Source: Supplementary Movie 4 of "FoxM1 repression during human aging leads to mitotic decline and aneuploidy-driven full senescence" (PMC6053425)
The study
The authors film dividing human dermal fibroblasts, cultured at low passage from healthy male donors from newborn to over 80 years old, and ask how cell division compares across donor ages.

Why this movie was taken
It is one of a set of high-resolution movies of single dividing cells from newborn and elderly donors. This cell is from an 87-year-old donor; no drug or gene manipulation is stated apart from the two lentivirally expressed markers. H2B-GFP (green) labels chromatin; α-tubulin-mCherry (red) labels microtubules, with unassembled tubulin also giving a diffuse cell signal. Single panel, live spinning-disk confocal, 60x objective. Each frame is a maximum-intensity projection of a z-stack (0.8-1.0 µm steps) covering the whole mitotic cell, so depth is flattened. One frame every 90 s; the printed clock is min:s, from a first label of "00:0-180" (apparently 180 s before zero) to 76:30. What defines time zero is not stated for the movie. No scale bar is visible in the frames checked.

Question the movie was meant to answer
How do the chromatin, the microtubules and the cell as a whole behave over time as this cell divides?

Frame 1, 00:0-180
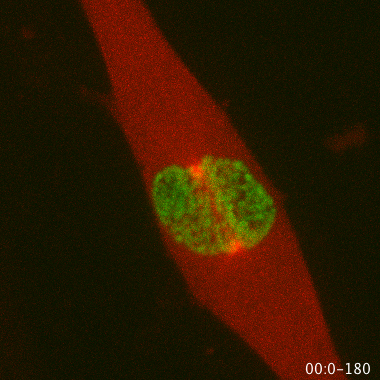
This dermal fibroblast from an 87-year-old donor is in late prophase, preparing to hand one copy of each chromosome to each daughter. In human cells generally, chromatin compacts, the two centrosomes move apart and nucleate microtubules, and nuclear envelope breakdown then lets those microtubules capture kinetochores. The spindle aligns the chromosomes, anaphase separates the sisters and cytokinesis splits the cell. The movie follows how promptly and accurately an aged donor's cell does this, with H2B-GFP reporting chromatin and α-tubulin-mCherry reporting microtubules.

The chromatin is already condensing, since H2B has resolved into coarse threads and clumps, but it still fills a nucleus with a smooth outline. The envelope is probably intact: tubulin signal is weak in the nuclear lobes compared with the cytoplasm, although envelope itself is unlabelled. The centrosomes have already separated to opposite sides of the nucleus, as two bright tubulin foci. Microtubules link them along a cleft between the lobes, probably running over or indenting the nuclear surface; the projection cannot tell which. Elsewhere tubulin is diffuse, with no resolvable interphase array, suggesting that the cell has largely dismantled it and freed subunits for the spindle. The cell body remains long and spread, so mitotic rounding has barely begun.

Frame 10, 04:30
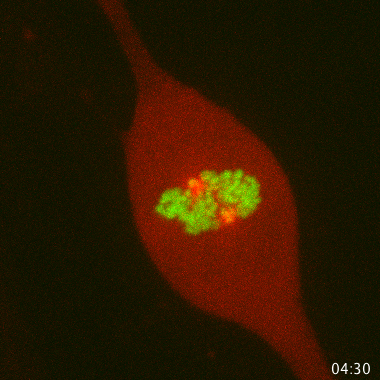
The cell has entered prometaphase and is now building its spindle inside the former nuclear space. The movie marks nuclear envelope breakdown at clock 00:00, when tubulin signal rises between the chromatin threads; this supports the earlier reading that the envelope was still excluding tubulin.

By 04:30 the chromosomes have shortened into thick, bright rods and drawn into a lumpy cluster much smaller than the nucleus. Condensins probably drive the compaction, while microtubule pulling, perhaps helped by actomyosin around envelope remnants as in other human cells, gathers them inward. They are not yet aligned in a plate.

The poles have moved together, to about half their previous separation, mostly after breakdown. Losing the nuclear surface that held them apart probably lets inward motor forces briefly outweigh Eg5's outward push, although spindle tilt would also shorten the projected distance.

Meanwhile the cell body swells around the chromosomes as one end thins to a narrow process, consistent with adhesion loss and cortical tension driving rounding.

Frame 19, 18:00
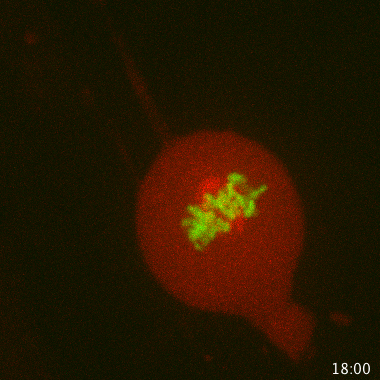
The spindle is bringing the chromosomes to its equator, but at 18:00, with no sister separation and no tight plate, the cell still looks prometaphase. By 07:30 the chromosomes sit in two groups flanking a microtubule-filled gap between closely spaced poles. In HeLa cells whose poles lie on opposite sides of the nucleus at breakdown, as here, outlying chromosomes collect on the surface of the young spindle before moving to its equator (PMC5832872). A side view of that would look like this, although flattened depth cannot exclude two separate clusters. From about 13:30 the gap fills and a ragged band forms across the pole-to-pole axis, as expected if kinetochores are gaining attachments to both poles. One arm points outward from 07:30 onward, perhaps pushed by chromokinesins.

The poles stop converging by 07:30 and then move only slightly apart, so outward and inward forces are probably near balance. Their tubulin foci dim and spread after 10:30, as microtubules redistribute along the spindle or the poles begin to leave the best-imaged depth.

Most of the body's retraction is over by 07:30, leaving a thin process probably still anchored to the substrate. The thicker opposite tail then shortens into a bulb, plausibly through actomyosin contraction, giving the spindle a near-spherical space.

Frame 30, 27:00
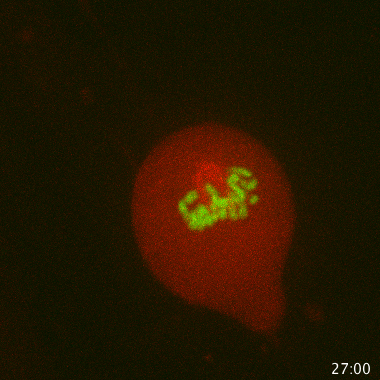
The spindle is probably tilting away from the plane of the substrate, which is likely what the movie's label, spindle mispositioning, refers to. Sideways, the chromosomes lie only about one sixth of the body's radius from its centre, so the absorbing tail makes the spindle look more displaced than it is. The pole away from the tail stays obvious, with microtubules bowing from it toward the chromosomes, while the opposite pole is still detectable at 24:00 and lost at 27:00. That pole has probably moved out of the imaged depth or behind the chromosomes, although loss of its microtubules could look similar.

The chromosome band looks looser by 27:00, with curved arms standing apart, and no tight metaphase plate is seen. Some chromosomes may lack stable attachments, but a plate viewed obliquely would also look ragged, so this is weak evidence for lost alignment. No sisters have separated, so the spindle checkpoint is probably still restraining anaphase.

In HeLa cells, integrin-linked kinase couples dynactin to integrins at the basal cortex, and losing it tilts the spindle (PMC4323648). Weak or uneven pulling of that kind as the cell rounds could explain the tilt here, but nothing in the movie reports cortical force. Meanwhile the tail bulb merges into the body as a blunt cone, as rounding continues.

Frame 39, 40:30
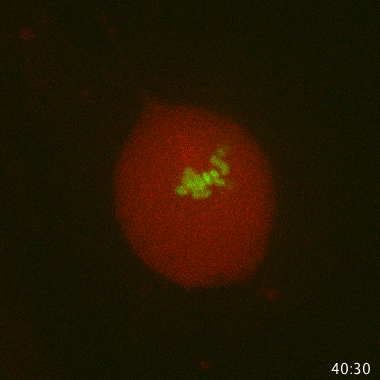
The spindle and its chromosomes are probably swinging or rising out of the imaged depth while the cell waits, still before anaphase, about 40 minutes after envelope breakdown. A neonatal fibroblast filmed in the same study had already separated its sisters by 21:00. Here the H2B signal drops by more than half between 27:00 and 40:30, while the diffuse tubulin signal falls only about 6%, so bleaching cannot explain it. The chromosome band shows separate rods by 34:30 and then shrinks by 40:30 to a small blurred group with a few chromosomes trailing to one side. Much of that shrinkage is chromosomes going out of view, not alignment, so whether a metaphase plate exists cannot be judged. No paired sister sets move apart.

The remaining pole's tubulin focus fades over the same period, to near the diffuse background by 36:00, and the other pole does not reappear. Fading of chromosomes and pole together again fits movement in depth better than microtubule loss. The checkpoint is probably still active, perhaps because attachments are still being corrected, but no marker reports it.

The tail is absorbed by about 34:30, completing most of the rounding. A small point then forms on the opposite side by 40:30, probably where the old thin process still anchors the cortex, and the body begins to shift that way.

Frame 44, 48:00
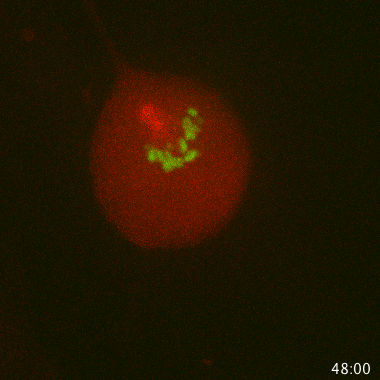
The pole nearer the thin process is coming back into view 48 minutes after envelope breakdown, while most of the chromosomes are still out of it. A faint microtubule streak at 42:00 weakens, then by 46:30 returns as a rod, brighter and more compact at 48:00, pointing toward the process. So quick a return makes movement in depth the likelier cause of the earlier fading, although rapid regrowth is possible.

The visible chromosomes spread into a broken arc open toward this pole, with no tubulin focus on their far side. Total H2B signal stays at about a third of its 18:00 level, so the arc is probably one edge of a larger chromosome mass. A steeply tilted bipolar spindle, with its second pole hidden, is the simplest reading because two poles were clear earlier. A spindle collapsed to one pole would also give such an arc and is not excluded. No sisters have separated, but prometaphase and metaphase cannot be told apart in this view. A small signal of about chromosome size lies apart on the pole side only at 45:00, probably a briefly unaligned chromosome.

The body, now smooth and nearly round, moves about a quarter of its diameter toward the process between 40:30 and 48:00, while the rest of the field stays put, so tension in that anchor is probably pulling it.

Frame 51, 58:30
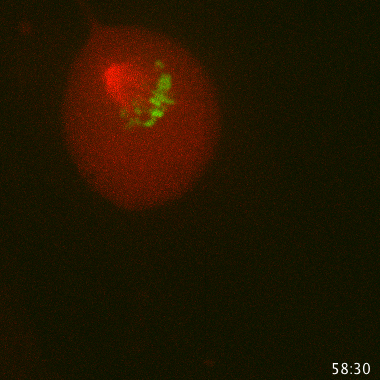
The cell is still held before anaphase at 58:30, with its spindle now seen largely from one end. Tubulin at the near pole changes from a short rod into a brighter, broader fan reaching toward the chromosomes, nearly tripling its signal since 48:00. H2B goes the other way, falling to a few spots by 55:30, about a fifth of its 48:00 level, before partly returning by 58:30. One pole filling in as chromosomes drop out is what a steeply tilted spindle would show, with this pole inside the imaged depth and the chromosomes mostly beyond it. More microtubules may also have been nucleated or bundled at the pole. A monopolar spindle cannot be excluded from these frames alone.

The visible chromosomes keep a ragged arc at a roughly constant distance from the pole, so they are not yet moving poleward. They could be the near rim of an aligned plate or chromosomes still unaligned; the delay therefore cannot be assigned to failed congression. In HeLa cells, loss of palladin both tilts the spindle and lengthens metaphase (PMC5603589), so tilt and delay can occur together, though neither is shown to cause the other here.

The whole body moves about another third of its diameter toward its thin process, probably drawn by tension in that anchor, with the near pole leading.

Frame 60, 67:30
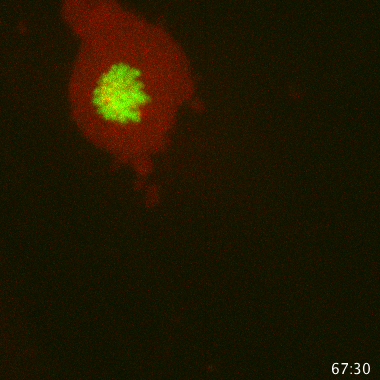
The cell has entered anaphase and is leaving mitosis. The movie marks anaphase at 60:00, an hour after envelope breakdown, so the checkpoint has probably been satisfied and cohesin cleaved. Between 58:30 and 63:00 one chromosome set sweeps into view and closes around the visible pole. H2B triples by 60:00 as a rosette of radial arms appears, then nearly doubles again by 63:00, with the rosette's centre coming to lie over the pole's microtubules. This is probably one sister set moving toward its pole, seen down the spindle axis, which explains the sudden return of chromosomes that had been out of view. The other set should then lie deeper, out of range, so segregation is not yet seen directly. By 66:00 the set is a dense, ragged disc. Focused tubulin falls to about a third of its 60:00 level, as spindle microtubules disassemble, but a small focus remains at the disc's edge.

The cortex blebs from 63:00, vigorously by 66:00, probably because actomyosin contraction raises pressure where membrane attachment is weak. The body's far edge, away from the process, draws in by about a fifth of its length between 60:00 and 66:00. That could be a steep furrow cutting in above the substrate or the far half lifting off; no furrow is resolved. An isolated patch of cytoplasm beyond that edge at 66:00 is a bleb or part of the hidden half touching down. By 67:30 a large lobe bulges along the old process.

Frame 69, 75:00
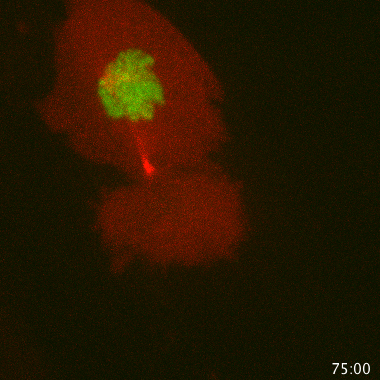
The cell is in telophase and cytokinesis, with one daughter settled on the substrate before the other. A second cytoplasmic body appears beside the chromatin-containing daughter, first as separate patches at 69:00, then as a continuous sheet by 75:00. It is probably the sister descending from above and touching down, which fits the movie's label "asynchronous adherence" at 70:30 and the steep spindle. In the neonatal cell filmed in the same study, both daughters stay in view side by side from anaphase onward.

Short microtubule strands below the chromatin at 69:00 give way by 70:30 to a bundle running from near the chromatin to the junction between the daughters. By 72:00–75:00 its junctional end is dense and bright, probably central-spindle microtubules compacted into a midbody by the closing contractile ring. The bundle's other half is probably out of the imaged depth. A separate tubulin focus persists at the chromatin's edge from late anaphase, with a short arm of microtubules across the chromatin, probably the old spindle pole's centrosome beginning an interphase array. The sister shows no H2B signal yet, so segregation remains unconfirmed.

The visible chromatin enlarges and dims, suggesting decondensation, while its daughter's blebs subside and its edges spread, consistent with cortical relaxation and renewed adhesion.

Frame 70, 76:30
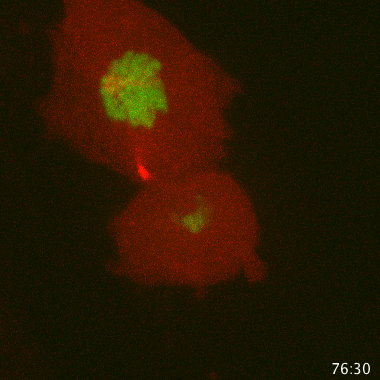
The second daughter also carries chromatin, so anaphase delivered chromosomes to both cells. H2B signal appears inside this daughter for the first time at 76:30, as a dim, irregular patch, probably the lower part of its chromosome mass entering the imaged depth as the cell settles. This is the direct support the steeply tilted bipolar spindle needed, because a single-pole spindle would not be expected to place one set in each daughter. Whether segregation was equal cannot be judged, because much of this chromatin may still lie out of range.

The midbody bundle has lost much of its faint extension toward the first daughter's chromatin, while its dense end persists at the junction. Outlying central-spindle microtubules are probably disassembling as the stable midbody core remains. Abscission is not visible.

The second daughter's outline becomes fuller and more sharply defined but keeps small protrusions, so its adhesion still lags behind that of its spread sister.

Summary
A dividing fibroblast uses microtubules to align and separate its chromosomes, while its cortex rounds, splits and re-spreads. This cell began in late prophase, with condensing H2B-labelled chromatin between two separated centrosomes. The nuclear envelope broke down at the marked 00:00, when tubulin entered the nuclear space. By 04:30 the chromosomes had compacted and the poles had come to about half their earlier separation. By 18:00 the cell was nearly round, with a ragged chromosome band between two poles. The second pole was lost from view between 24:00 and 27:00, as the spindle probably tilted out of the substrate plane. H2B then faded to under a tenth of its 18:00 signal by 55:30, while the near pole returned from 46:30 and brightened, as expected if the chromosomes lay beyond the imaged depth. Anaphase was marked at 60:00, when one chromosome set swept into view and closed on the near pole by 63:00. Blebbing followed from 63:00. A second cell body touched down from 66:00–69:00, and a midbody-like bundle formed from 70:30. Chromatin in the second daughter at 76:30 showed that both had received chromosomes. Abscission was not seen.

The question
The movie answers partly. It clearly shows condensation, rounding, an hour from marked breakdown to marked anaphase, and daughters re-adhering at different times (00:0-180, 18:00, 60:00, 70:30, 76:30). In the study's example neonatal cell, anaphase was marked at 21:00 and both chromosome sets stayed in view. Microtubules change from two centrosomal foci to a spindle, then to a midbody-like bundle. A steeply tilted spindle links the hidden pole, the missing chromosomes, the end-on rosette and the late-landing daughter, but it is inferred from projections. Alignment after about 27:00, the second sister set in anaphase and the equality of segregation are hidden. The delay probably reflects checkpoint activity, but no checkpoint marker was imaged. One cell cannot show an effect of donor age.

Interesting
The centrosomes were well separated in prophase, yet came to about half that distance by 04:30. Inward motor force may have outweighed Eg5 after the envelope was lost. I am confident the projected distance fell, but unsure of the cause. Three-dimensional centrosome tracking with mild Eg5 or HSET perturbation would test this.

Between 40:30 and 58:30 the body moved more than half its diameter toward the thin process, with the near pole leading in the later part. The process could attract astral microtubules and tip the spindle, or simply pull the whole cell. The movement is clear, its cause uncertain. Laser-cutting the process, adhesive micropatterns and LGN/NuMA imaging, with full-depth stacks, could separate these.

A tubulin focus stays at one edge of the first daughter's chromatin from 66:00 to 76:30 and sends a short arm across it, while the midbody-like bundle sits at one side of the daughter junction. The focus is probably the old spindle pole rebuilding an interphase array, and the bundle's position may reflect lopsided furrowing. Confidence is fair for the pole, low for the furrow. Centrin, anillin and full-depth imaging would test both.

